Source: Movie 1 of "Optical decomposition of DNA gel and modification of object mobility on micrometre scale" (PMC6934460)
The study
The authors build gels from two crosslinking DNA motifs (Y-DNA and L-DNA), with a quencher (BBQ-650) on the L-DNA sticky ends that absorbs red light and releases heat. A short strand, Cap-DNA, that can bind the Y-DNA sticky ends is also present. They test how patterned light affects the gel and small objects in it. There are no cells.

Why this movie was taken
It belongs to the patterning experiment, with one movie per light pattern (letters D, N, A and a bitten apple). By file order this should be the D pattern, 660 nm, averaging about 570 W/cm² over the pattern. Single grayscale panel: fluorescence of DAPI, a dye that binds double-stranded DNA. Filters block the red light, so the pattern itself is not imaged. Exposure 0.5 s, 2 frames per second; printed clock 0 to 150 s. No scale bar; the exact moment irradiation starts is not stated. Contrast was stretched image by image in the figures, possibly here too.

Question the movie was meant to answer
Does DAPI fluorescence of the gel change during patterned irradiation, and if so where and when?

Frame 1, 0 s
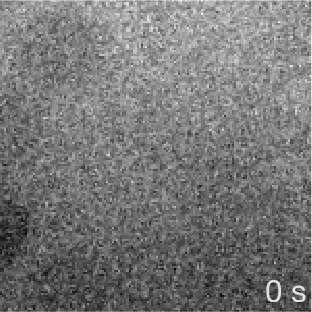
The gel is a network of two synthetic DNA building blocks, three-armed Y-DNA and linear L-DNA, held together where their complementary sticky ends pair. DAPI sits in the minor groove of double-stranded DNA and fluoresces far more strongly there than free in solution, so its signal reports how much duplex, in motif arms and crosslinks together, lies at each place. BBQ-650 on the L-DNA ends absorbs red light and releases the energy as heat. That heat could act in two opposing ways: it could free Y-DNA ends from Cap-DNA so that more L-DNA pairs, or melt the short crosslinks themselves. In an earlier design with the quencher on Cap-DNA, light raised DAPI signal by making gel, while stronger, longer light lowered it at the beam centre (PMC5830774). A local loss could also mean DNA moving away, while warming dims DAPI directly and its excitation light can bleach it.

At 0 s the gel shows no patterned response: DAPI-stained DNA fills the field without a letter-shaped boundary. Signal declines gradually across the field, probably from uneven illumination or gel thickness. Two darker patches recur at nearly the same places in the N and A recordings, so they are more likely shadows or fixed features than DNA-poor gel. With the signal barely above pixel noise, only broad changes will be trustworthy.

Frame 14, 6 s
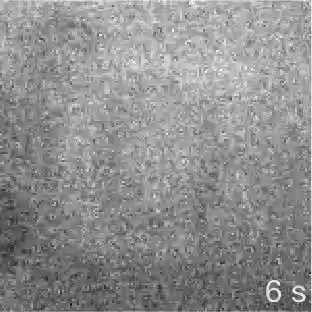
The DNA begins to respond, and it responds by gaining duplex signal. The gel in the middle of the field starts to brighten at about 2 to 3 s, and by 6 s a broad square has risen relative to the distant gel. Inside the square the gain is uneven: a faint D-shaped outline, straight on one side and curved on the other, has gained only about a quarter as much as the gel it encloses. The letter is barely above the noise at this stage. Overall brightness flickers between frames and may reflect contrast stretching, but uniform stretching would not favour the square or spare the D.

The direction matters: warming, bleaching and net duplex melting should all dim DAPI, so they do not explain a gain. DNA may be gathering there, or more strands may be pairing. The better guess is that mild heat frees Y-DNA ends held by Cap-DNA, letting them pair with L-DNA, as light does in a related DNA gel (PMC5830774). If so, the gel that gains most is probably the lit gel, and the D is a gap in the light.

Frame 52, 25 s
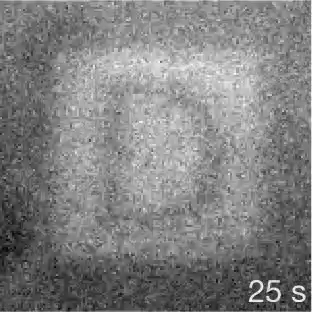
The gel inside a straight-edged square keeps gaining DAPI-stained duplex, and a D stands out in it from about 9 s because its strokes gain more slowly. The D is not losing duplex: relative to the distant gel its strokes also rise, to roughly half the gain of the enclosed gel by 25 s. Between 9 and 25 s the enclosed gel and the square's outer band both about double their gain, so the response has not reached a plateau.

The pattern argues for inverted illumination, with red light filling the square except the D. If the strokes were lit, the gel receiving least light would show the largest change. The N recording behaves the same way, with the gel around its letter brightening first. In the lit gel, heat from BBQ-650 probably frees Y-DNA ends from Cap-DNA so that L-DNA can pair with them. The strokes may gain less because they receive only conducted warmth, stray light or mobile motifs.

No clear dark ring forms outside the square, so local pairing explains the gain better than DNA drawn in from the surroundings. Altered quenching of DAPI by BBQ-650 could also contribute.

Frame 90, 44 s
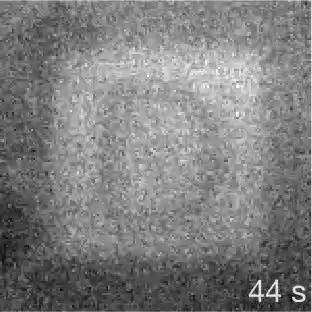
The gel enclosed by the D has passed its peak while the strokes are still catching up, so the letter is losing contrast from both sides. Relative to the distant gel, the enclosed duplex signal levels off between about 28 and 38 s and is falling by 44 s. The square's outer band peaks near 40 s and then holds. The strokes rise a little further over the same interval, leaving them as shallow, softer-edged troughs. The upper band and the corner beyond the curve remain brightest.

Heat normally spreads over such microscopic distances in well under a second, so this slow turn suggests more than warming. The gel that gained most is turning first, and it lies in the middle of the square, where heat from all sides should overlap. Probably the supply of Cap-DNA-blocked ends is running out there and the crosslinks themselves begin to open. DAPI bleaching could lower the signal but should not single out the enclosed gel.

The square's flank beside the straight stroke has shifted slightly outward since 25 s, by only a few per cent of the square's width, so DNA may be starting to move.

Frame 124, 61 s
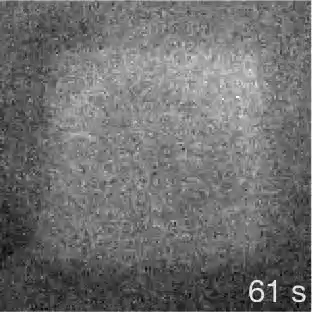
The D vanishes because the gel it encloses has lost its extra duplex, not because the strokes have filled in. From 44 to 61 s the enclosed signal falls by nearly a third of its gain relative to the distant gel, while the strokes stay almost level. The difference is barely traceable by 56 to 58 s and reaches zero at about 61 s. Mixing of motifs between the two should have raised the strokes, which is not seen.

The square's outer band has begun to decline too, but more slowly, and it still holds more DAPI-stained duplex than the outer gel, most of all at the corner beyond the curve. A loss that leads in the middle and lags at a corner fits heat overlapping at the centre of a lit square, where crosslinks would open and loosened DNA could leave.

The lower flank beside the straight stroke bulges outward, now by about 8 per cent of the square's width compared with 13 s. A light pattern that stays put would not move this edge, so loosened DNA is probably spreading or flowing. Whether the light is still on cannot be told directly.

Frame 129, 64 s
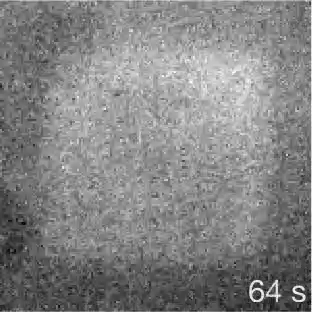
The gel barely changes over these three seconds: the D does not return, and the square holding more DAPI-stained duplex persists, still brightest at the corner beyond the D's curve. A field-wide rise in signal is no larger than the earlier flicker, so it says nothing about pairing.

The strokes and the gel they enclose now carry similar signal although they reached it differently, the strokes by a slow rise that levelled off and the enclosed gel by a larger rise and a fall. Equal signal therefore need not mean an equal network: the strokes may be intact while the enclosed gel is already loosening.

The square's middle and lower parts stay dimmer than its upper band, and this broad dip does not trace the strokes. That fits loss led by the centre of the heated square, though DAPI alone cannot tell opened crosslinks from departed DNA. The outward bulge noted at 61 s has not clearly grown in so short a time.

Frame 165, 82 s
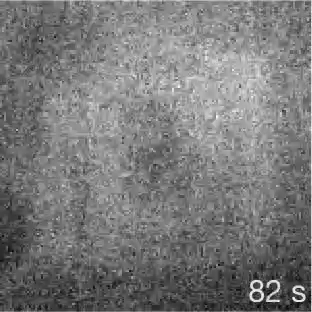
The gel enclosed by the D keeps losing DAPI-stained duplex and now forms a minimum of its own. The dip is faint around 73 s, distinct by 79 s and deepest at 82 s, by when most of the gain made in the first half-minute has gone. The strokes hold almost level, while the square's outer band falls more slowly. Mixing flattens differences and cannot carve such a minimum, so signal is being removed where heating should be strongest, at the middle of a square that is probably lit everywhere except the D. Crosslinks there probably open and loosened DNA drifts away.

The square is also deforming: its lower edge blurs, the corner on the straight-stroke side of the top recedes, and the lower flank on that side now reaches outward by about 15 per cent of the square's width. The gel just outside that flank gains signal as the inside loses it. Such uneven change suits loosened DNA spreading or flowing outward better than a fixed light boundary. Bleaching would neither move the edge outward nor brighten gel beyond it.

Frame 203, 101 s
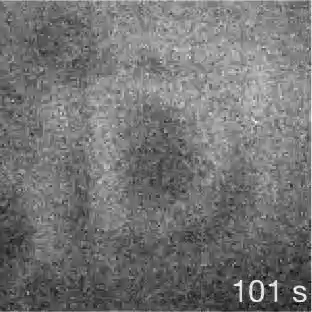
The DNA has turned the D inside out, but by loss around the letter rather than gain within it. The enclosed dip broadens into a well-defined oval by about 88 s and falls below its 0 s level, relative to the distant gel, from the early 90s. From then to 101 s a straight stroke and a fainter curved one stand out as bands with more DAPI-stained duplex than the gel on either side. Over the same interval the strokes themselves drop slightly, while the gel beyond them loses nearly all its early gain and reads as a darker moat.

Loss on both sides of steady strokes fits light that fills the square and spares the D. BBQ-650 heat, having first raised pairing, probably now opens the Y-DNA and L-DNA crosslinks of the lit gel, while the cooler, unlit strokes keep their network. A related gel likewise dims at the beam centre under strong, long irradiation (PMC5830774).

The gel outside the square on both flanks has brightened, most beside the straight stroke, so part of the lost signal is probably DNA that moved outward. Melting in place may account for the rest.

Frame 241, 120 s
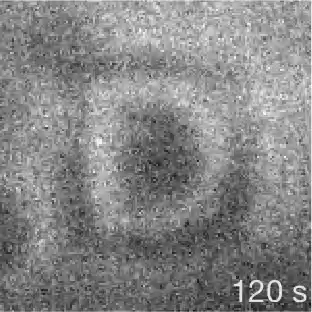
The gel around the strokes keeps losing duplex, which leaves the upright D as a nearly closed band of higher DAPI signal. By about 110 s the top and bowl join the straight stroke, though the bowl's lower part stays faint. The enclosed gel darkens into a clear oval, and the moat extends across the top and around the bowl by 107 to 113 s, dropping below its 0 s level relative to the distant gel. The straight stroke and the curve's outer side lose little, while the top and lower bowl fall further, so no stroke gathers DNA.

The moat lies in the outer part of the early bright square, so it probably marks lit gel whose crosslinks are opening, one step behind the hotter centre. Its inner edge follows the letter because the light stops there. The band sharpens without widening, as expected if its limits are set by light. Simple cooling or quencher bleaching would not remove signal from the gel outside the strokes.

The flanks outside the square stay brighter than at the start, consistent with displaced DNA. DAPI still cannot separate departed strands from lost pairing.

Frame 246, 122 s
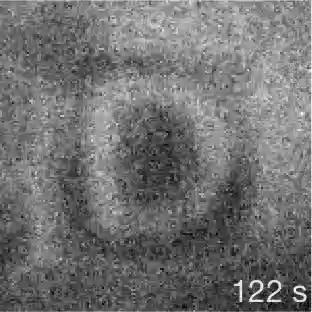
The gel holds its reversed D without visible change over these two seconds: the band richer in DAPI-stained duplex, the depleted oval it encloses and the moat around it all keep their places and widths, and the lower bowl stays the weakest part. A slight field-wide dimming by 122 s is no larger than the earlier flicker, so it does not indicate melting of the band.

This steadiness fits a pattern cut by the slow opening of crosslinks and departure of DNA around the strokes, which has taken tens of seconds to develop. Local temperature, by contrast, should follow the light within a second or so, and because warmth dims DAPI directly, switching the light on or off should make the lit gel jump in brightness relative to the strokes. No such jump appears, so irradiation probably did not change in this interval, although a small step could hide in the noise. Whether the light is on remains unknown.

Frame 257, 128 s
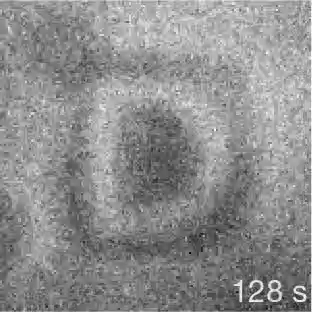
The gel around the reversed D is still slowly losing duplex, and that is what strengthens the letter. Relative to the distant gel, the oval and the moat both drop further by 128 s, while the strokes decline less. The faint lower bowl now reads as part of the band by about 126 to 128 s, yet it has not filled: its own signal falls slightly, and it shows up because the moat beneath it falls faster. The field-wide rise in DAPI signal at 128 s stays within the earlier flicker.

The oval remains the broader, more evenly depleted zone. It lies at the middle of the square, where heat should be highest, and it began to lose signal first, whereas the moat borders cool outer gel that can carry heat away and perhaps resupply motifs.

Beyond the upper curve the shallow moat is wide and its outer edge somewhat squared. It reaches toward the corner where the early bright square was strongest, as expected if the whole square outside the letter is lit and its cooler corner loosens last.

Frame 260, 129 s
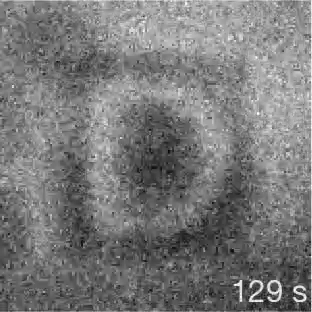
The gel holds its reversed D over this short interval. The band richer in DAPI-stained duplex, the depleted oval it encloses and the surrounding moat keep their positions and widths. DAPI signal falls across the whole field by 129 s, but strokes, oval and outer gel dim together and no more than in earlier flicker, so this is not evidence of melting or of a change in heating.

Local contrast that persists while overall brightness wanders suggests that the DNA in the band is held in place, probably by Y-DNA and L-DNA crosslinks that form and break but keep most motifs in the network. The depleted gel on either side is not visibly refilled from the strokes or from outside, although a second or so is too short to tell a fixed network from a balanced exchange.

The moat beyond the upper curve still reaches into a somewhat square corner, consistent with light falling on the whole square outside the letter.

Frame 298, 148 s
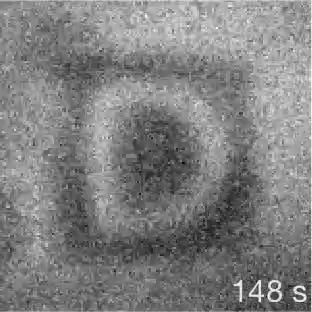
The lit gel keeps thinning around the strokes, so the reversed D becomes smoother and better defined without gaining duplex. From 129 to 148 s the oval and every part of the moat fall further relative to the distant gel, the moat fastest. The strokes also decline, but more slowly, and the lower bowl stays weakest, now a little below its 0 s level. The straight stroke loses more along the side facing the oval, leaving its crest nearer the outer side, so the band may be eroding from the heated centre. With no abrupt jump in brightness, there is again no sign of the light switching.

The moat is the more telling part. By 145 to 148 s its outer edge runs nearly straight across the top and along the curved side, meeting in a corner, roughly where the early bright square ended. That region, once brighter than the outer gel, is now dimmer except in the strokes. Loss that fills a square but spares the letter is what light projected around the D should produce, as heat opens crosslinks and loosened DNA escapes. DAPI cannot separate lost strands from lost pairing.

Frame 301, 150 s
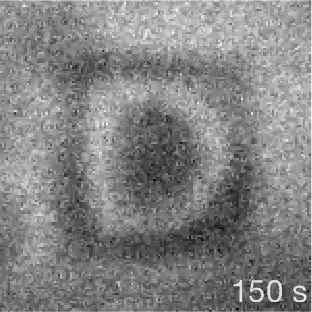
The gel ends the recording with its reversed D intact and no visible change over these two seconds. The band richer in DAPI-stained duplex, the depleted oval inside it and the squared moat outside keep their places and widths, while signal dips and recovers across strokes and outer gel together, within the usual flicker.

The strokes therefore never passed from loss to gain. They rose slowly, levelled off and then declined, still slightly above their starting signal along the straight stroke and curve. It is the gel around and inside the letter that reversed, from a large early gain to a loss well below its start. That order fits red light projected everywhere in the square except the D: heat first probably frees Cap-DNA-blocked ends for pairing, then opens crosslinks until DNA leaves. The brighter gel just outside the square's flanks suggests that some of it moved there. Without a recognisable light-off period, the movie cannot show whether the depleted gel would re-form once cooled.

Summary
The gel holds together where Y-DNA and L-DNA sticky ends pair. BBQ-650 turns red light into heat at those crosslinks, and Cap-DNA competes for the Y-DNA ends. DAPI reports duplex. At 0 s no pattern is visible. From about 2 to 3 s a square begins to brighten relative to the distant gel, and a D shows inside it because its strokes gain only about half as much by 25 s. The enclosed gel levels off at about 28 to 38 s and then falls, so the D loses contrast and vanishes near 61 s while its strokes stay level. The enclosed gel becomes a clear minimum by 82 s and falls below its starting signal in the early 90s. The square's outer band follows, and by 101 s the D stands out with reversed contrast. It sharpens to 150 s between a depleted oval and a squared moat, while the strokes slowly decline.

The square minus the D is therefore what responds, first gaining and then losing duplex signal. The N and A recordings show the same sequence around their letters, and the apple's surroundings also darken. Light projected everywhere in the square except the letter explains all four. Heat probably frees capped ends first and later opens the network so that DNA leaves. A related quencher-heated gel also brightens under light and dims at the beam centre when light is strong and long (PMC5830774).

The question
Yes: DAPI fluorescence changes, with a clear place and time course. At 44 s the square is brighter than the outer gel, with a faint dark D. At 101 s the contrast is reversing, and at 128 and 150 s the oval and surrounding moat are clearly dimmer than the D and much of the outer gel.

The light itself is not imaged, so inverted illumination is a strong inference, not an observation. The movie also cannot fix when irradiation began or whether duplex melted or DNA left. Contrast stretching, DAPI's temperature sensitivity and bleaching prevent reading absolute duplex amounts, so changes relative to the distant gel are the reliable evidence.

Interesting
1. The gel enclosed by the D and the square's outer band brighten early (44 s), then become depleted (128 to 150 s). Pairing may rise as Cap-DNA leaves, before crosslinks open and loosened DNA escapes. I am confident of the reversal and its repeat in the N and A movies, but not of this mechanism. Test it by imaging the projected pattern, omitting Cap-DNA or BBQ-650, and labelling Y-DNA and Cap-DNA separately.

2. Gel outside the square's flanks brightens at 101 to 150 s, most on the straight-stroke side, where the flank had already bulged outward by about 15 per cent of the square's width at 82 s. Displaced DNA may collect there through diffusion, flow or swelling. Similar bright gel borders the N and A patterns, so my confidence is fairly high that it is real. Track embedded beads and covalently labelled DNA.

3. Loss starts at the middle of the square (by 44 s, obvious at 82 s) and comes last at the corner beyond the curve. The middle of a heated square should be hottest, so timing may map temperature. My confidence is moderate, because light may be uneven. Add a temperature-sensitive dye and vary the power and size of the square.

